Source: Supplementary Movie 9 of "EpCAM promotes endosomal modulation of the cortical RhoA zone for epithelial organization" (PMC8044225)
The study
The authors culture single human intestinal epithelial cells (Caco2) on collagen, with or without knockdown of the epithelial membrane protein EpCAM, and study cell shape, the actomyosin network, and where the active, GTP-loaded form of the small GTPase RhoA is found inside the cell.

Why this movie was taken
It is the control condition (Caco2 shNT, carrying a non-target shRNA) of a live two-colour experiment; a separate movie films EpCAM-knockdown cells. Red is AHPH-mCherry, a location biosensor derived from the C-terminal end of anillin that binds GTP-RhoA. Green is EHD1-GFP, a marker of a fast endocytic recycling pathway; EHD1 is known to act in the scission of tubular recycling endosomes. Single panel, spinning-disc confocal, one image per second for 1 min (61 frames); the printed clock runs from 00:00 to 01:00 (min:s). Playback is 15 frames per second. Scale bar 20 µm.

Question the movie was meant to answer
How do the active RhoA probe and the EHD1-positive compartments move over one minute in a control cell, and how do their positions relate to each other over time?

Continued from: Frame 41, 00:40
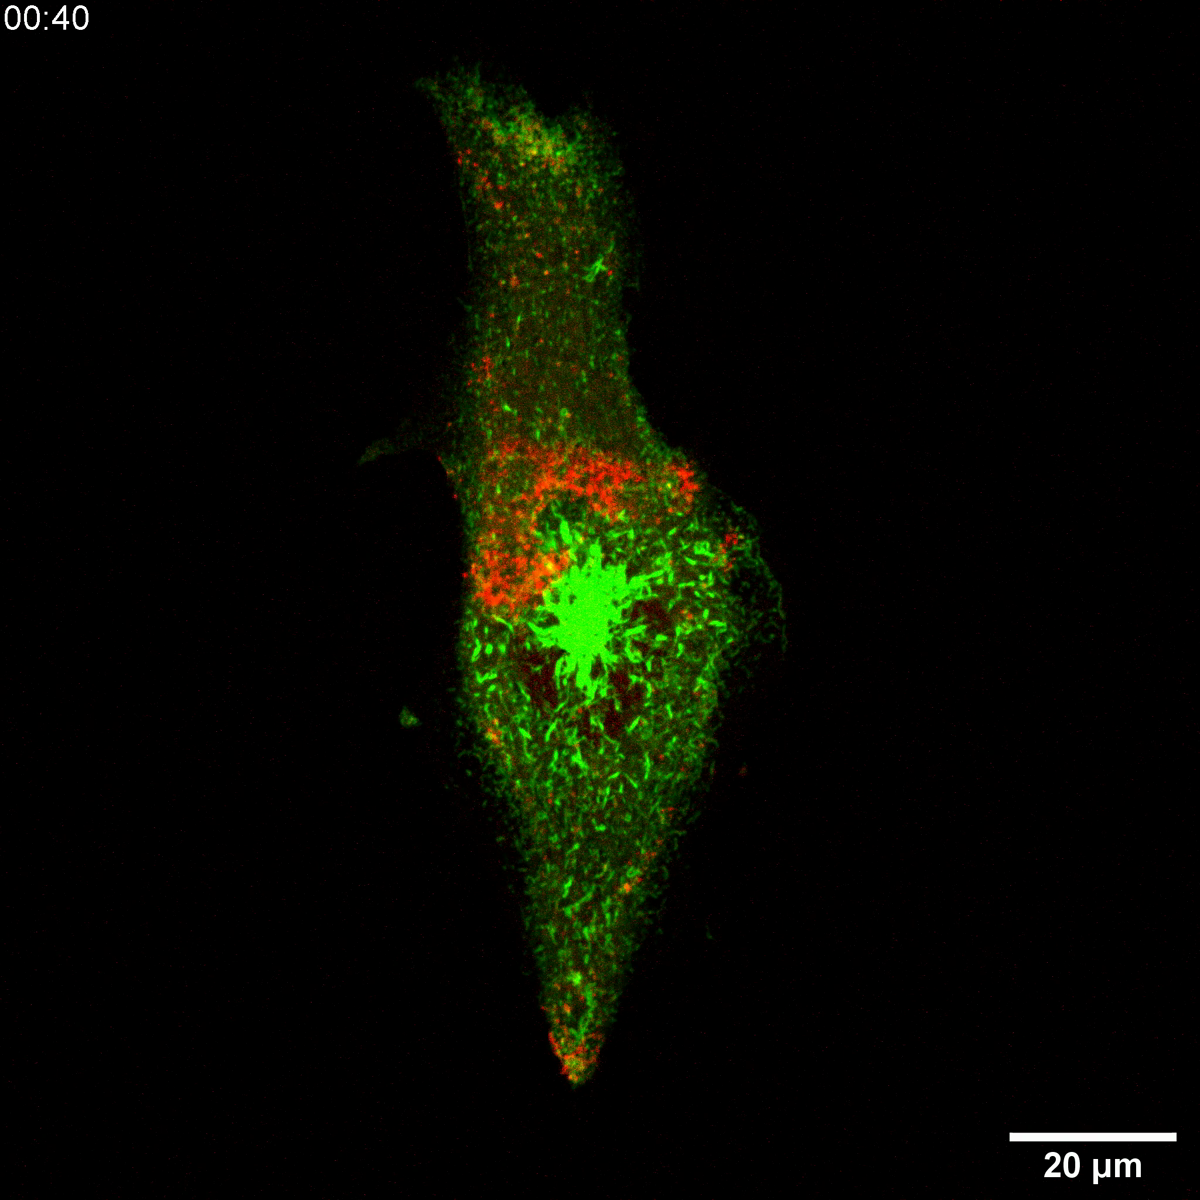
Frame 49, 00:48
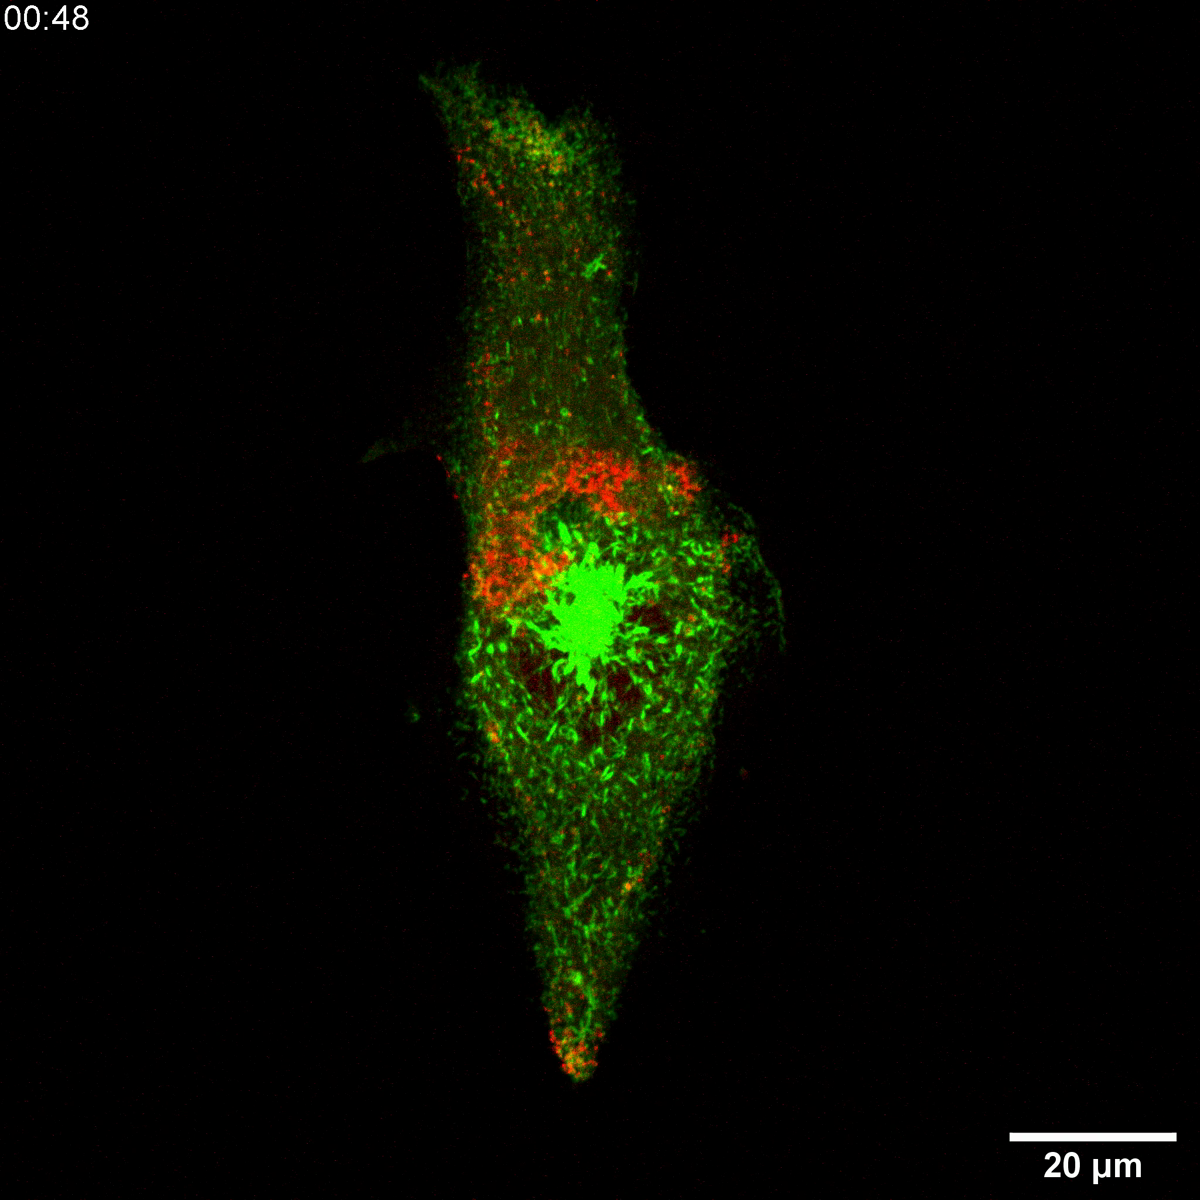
The active RhoA zone is opening in its middle while its ends hold or strengthen, so it behaves more like condensing patches than one solid block. The AHPH arch facing the hub, fairly continuous at 40 s, is now thinner and breaking into short pieces, and has lost about a quarter of its AHPH. The far lobe keeps its brightness despite bleaching, so in relative terms it gains. The arm along the concave edge, which thinned in the first 16 s, does not thin further. AHPH across the whole crescent falls no faster than bleaching, which favours granules moving or RhoA being reactivated elsewhere in the zone over simple loss. EHD1 rises only slightly, if at all, in the gap, which argues against recycling membrane simply replacing the active RhoA pool.

At the hub's edge, the blunt EHD1 element remains but its thin tip tubule is gone, as expected if the tubule was cut or retracted. The patch of overlap with AHPH there persists, and the neck ring still carries its AHPH spot.

Several AHPH puncta along the concave edge have kept their positions, suggesting anchoring at the cortex. On the opposite flank, a separate AHPH cluster has faded by about a third beyond bleaching. The EHD1-bearing remnant of the flap has faded almost completely.

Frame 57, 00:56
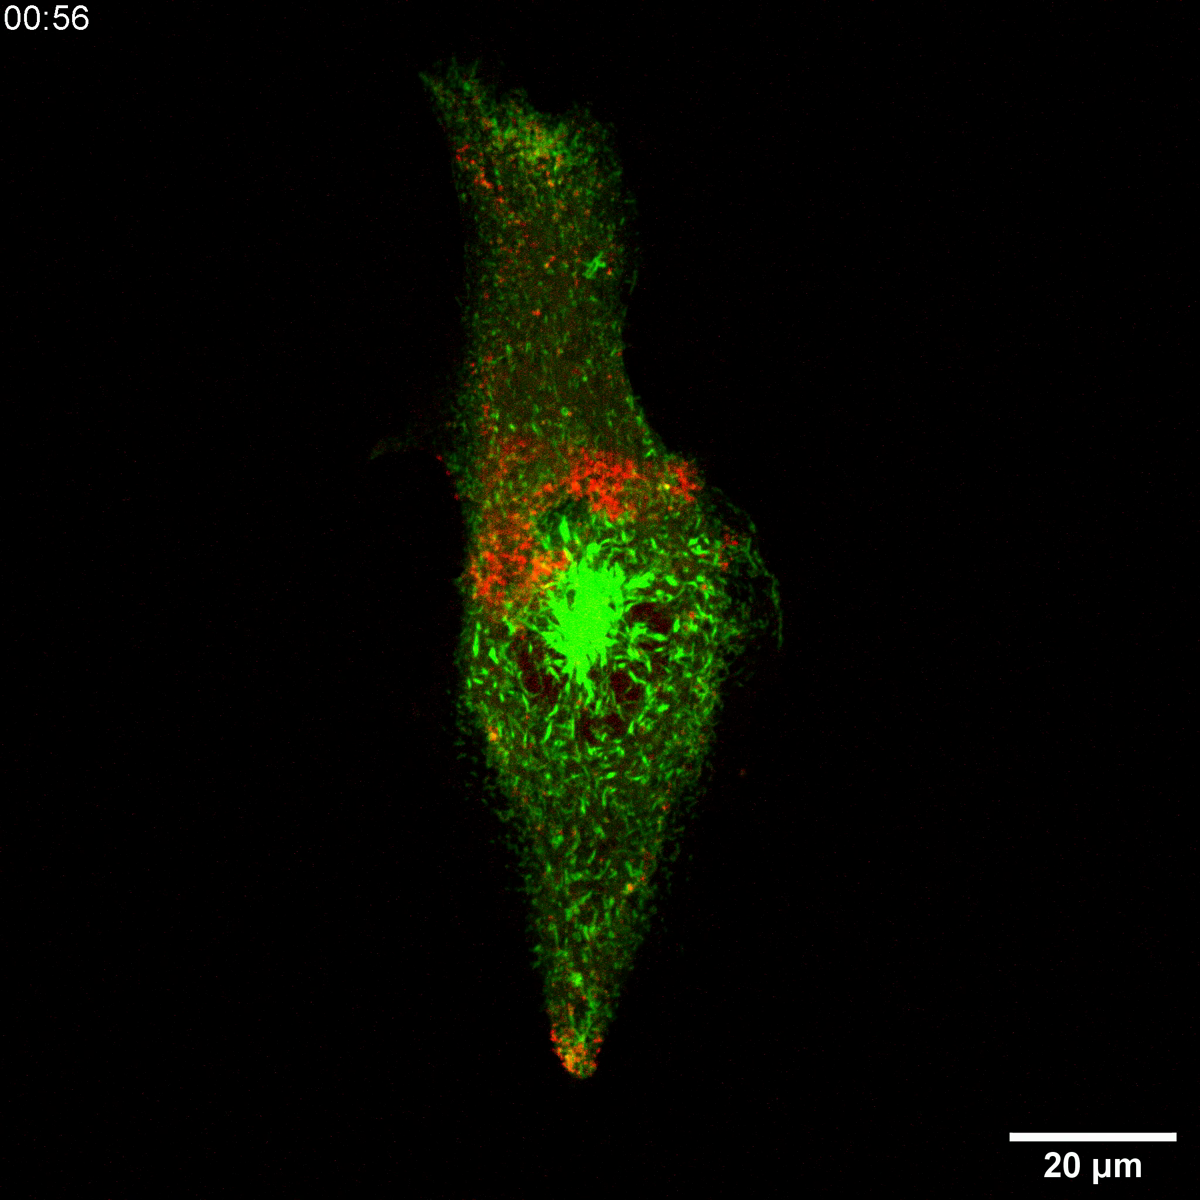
The EHD1 hub is pinching and rejoining membrane at its edge. The broad spike present at 48 s narrows, and by 50 s its end stands as a rounded bulb separated from the base. Over the next one to two seconds the bulb touches the base and thin tubules beside it again, and by 56 s it lies next to a curved tubule along the hub's edge. This is the closest the movie comes to a followed cut, though the neck could have narrowed below resolution or tilted out of focus. From other work, EHD1 scaffolds bulge a membrane tube and thin the stretches between bulges before scission (PMC6281616). The tall, blunt element next to it persists but has narrowed.

The zone of active RhoA does not follow these changes. AHPH's arch keeps clearing, leaving separate clumps between two surviving lobes, so the loosening was more than a brief flicker. Overlap at the hub's edge and the neck ring-spot pair both remain, suggesting stable local contacts rather than wholesale co-transport.

Three AHPH puncta along the concave edge keep their places, supporting cortical anchoring, but one lower down has vanished. The flank lamella tip draws back by about another 1 µm. The tapered tip has now retracted about 2 µm, and AHPH and EHD1 both grow denser in it, as expected if the tip is compacting.

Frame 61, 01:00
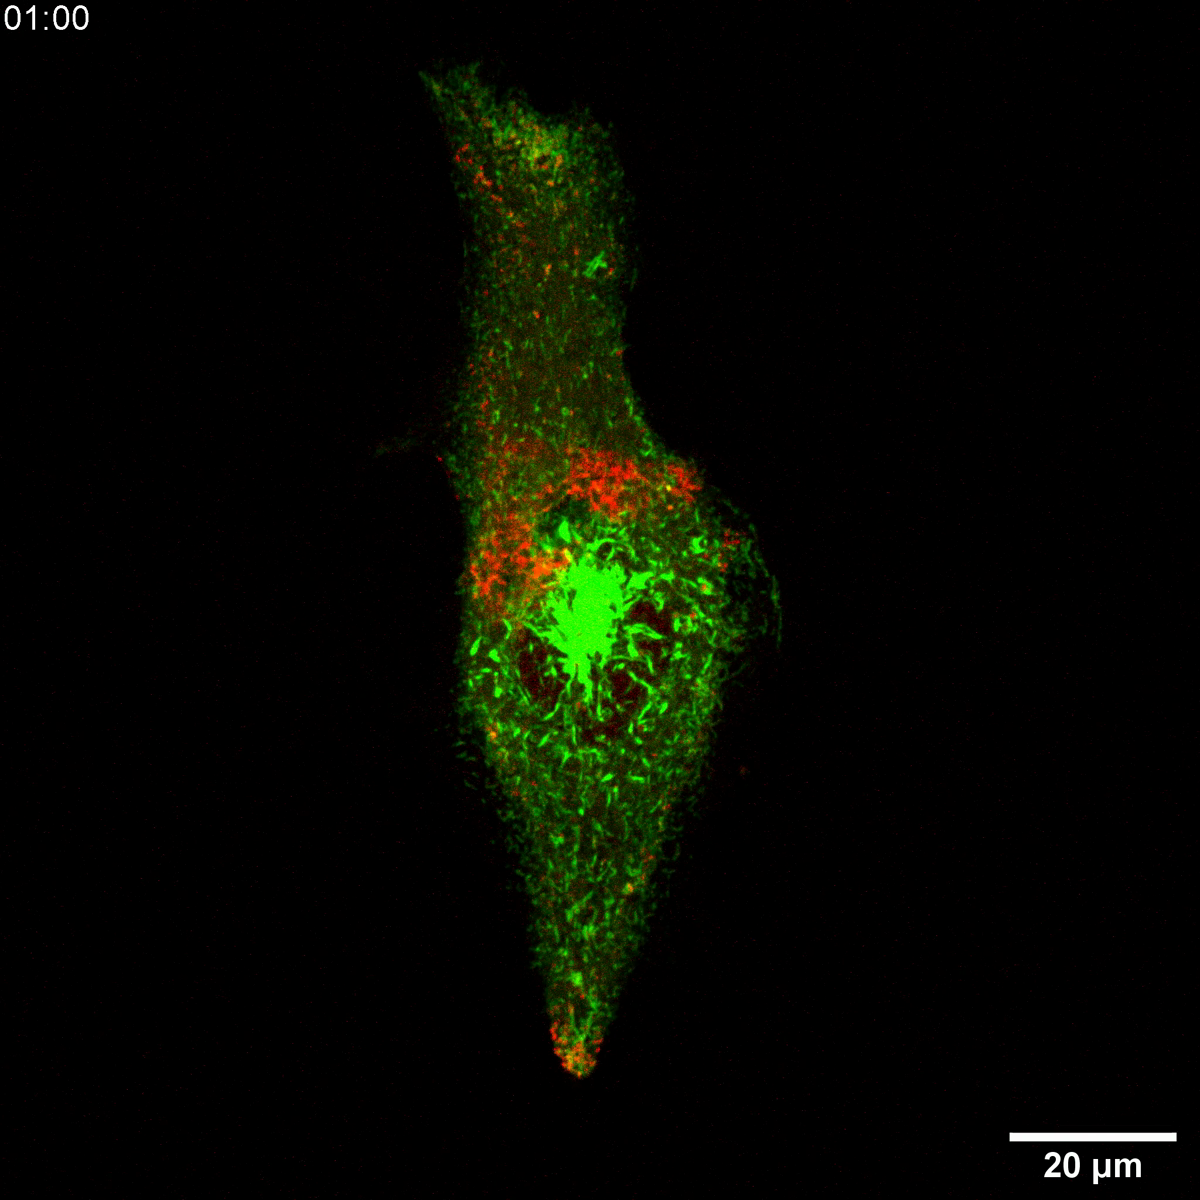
The EHD1 recycling compartment is still reshaping in these last 4 s. The rounded bulb and the curved tubule beside it now form one thick arch, so they were probably continuous or have fused, which weakens the idea that the tubule merely tilted into focus. The tall blunt element shortens and broadens into a wedge, as if its membrane were relaxing or turning on its axis. Beyond the crescent, compact EHD1 bodies are replaced by thinner rods.

The active RhoA zone keeps its late form: AHPH's two lobes persist with broken clumps between them, and the hub-edge overlap remains. The neck ring still shows a faint centre and keeps its AHPH spot, which has dimmed no more than bleaching predicts. The middle of the three cortical puncta has faded, so anchoring there is not permanent.

Across the minute, EHD1 membranes turn over within seconds beside a GTP-RhoA zone that stays next to the hub but condenses over tens of seconds into two lobes. The two meet at persistent local contacts and in brief encounters with single carriers, with no bulk co-transport visible. Whether recycling supplies that zone, or EpCAM matters to it, cannot be judged from this control cell.

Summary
RhoA-GTP drives actomyosin contraction, while EHD1 helps remodel and cut recycling tubules. In this cell, fast-changing EHD1 membranes border a slower zone of active RhoA. From 00:00 to 01:00, the dense EHD1 hub, probably the pericentriolar recycling compartment, stays in place while its tubules change from second to second. Blunt elements stand at its edge from about 00:16. At 00:50 the end of a spike appears to pinch into a bulb, which rejoins neighbouring tubules within about two seconds and is part of a curved arch at 01:00. Scission and extension are likely, but one optical plane cannot prove a cut.

The AHPH crescent beside the hub condenses. Its arm along the concave edge thins first (by 00:16), then its outer corner (by 00:32), then the middle of its arch (after 00:40), while the far lobe rises by about 80% relative to bleaching. AHPH summed over the crescent falls no faster than the whole cell bleaches, so active RhoA is redistributed more than lost. Overlap with EHD1 at the hub's edge persists.

Flank protrusions withdraw or fade, the neck narrows by about 2 µm, and the tapered tip retracts by about 2.1 µm.

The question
The movie answers this partly. EHD1 compartments rearrange within seconds, whereas the active RhoA zone reorganises over tens of seconds. The two pools mostly lie side by side. Away from the hub and crescent, AHPH puncta are no closer to EHD1 structures than random positions nearby. Contacts are local: a patch at the hub's edge, an AHPH spot beside one EHD1 ring in the neck throughout, and AHPH inside a second ring on the hub's other flank. They are also brief: between 00:13 and 00:22 an AHPH carrier crosses nearly 6 µm of the neck, meets one EHD1 spot for about a second, then reaches a stationary spot carrying both markers. Bulk co-transport is not visible, and EHD1 does not follow the crescent as it opens. One cell in one plane cannot establish shared membranes or delivery. Any role of EpCAM requires the knockdown movie and quantification.

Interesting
First, the tapered tip retracts steadily without clear advance of the broad end. AHPH and EHD1 both become denser in it, so compaction may explain the brightening, and RhoA-driven rear contraction remains a guess. Light stress is possible. Longer imaging at lower light, with a myosin marker and ROCK inhibition, would test it.

Second, the crescent empties arm by arm while the far lobe and the hub-edge patch gain. Granules could be moving, or RhoA could be switched off in one place and on in another. I am fairly sure of the shift, though focus drift could contribute. Z-stacks, a Rho-binding-deficient AHPH control and local photobleaching would separate these.

Third, the neck ring keeps its AHPH spot about 0.6 µm from its centre, and the spot shifts around it by roughly 0.4 µm. The second ring opens around its AHPH at 00:06 to 00:08 and is distorted after about 00:28. These may be tethered vesicles or domains of one endosome. Confidence is low from two pairs. Super-resolution tracking of many rings, against randomised positions, would test it.

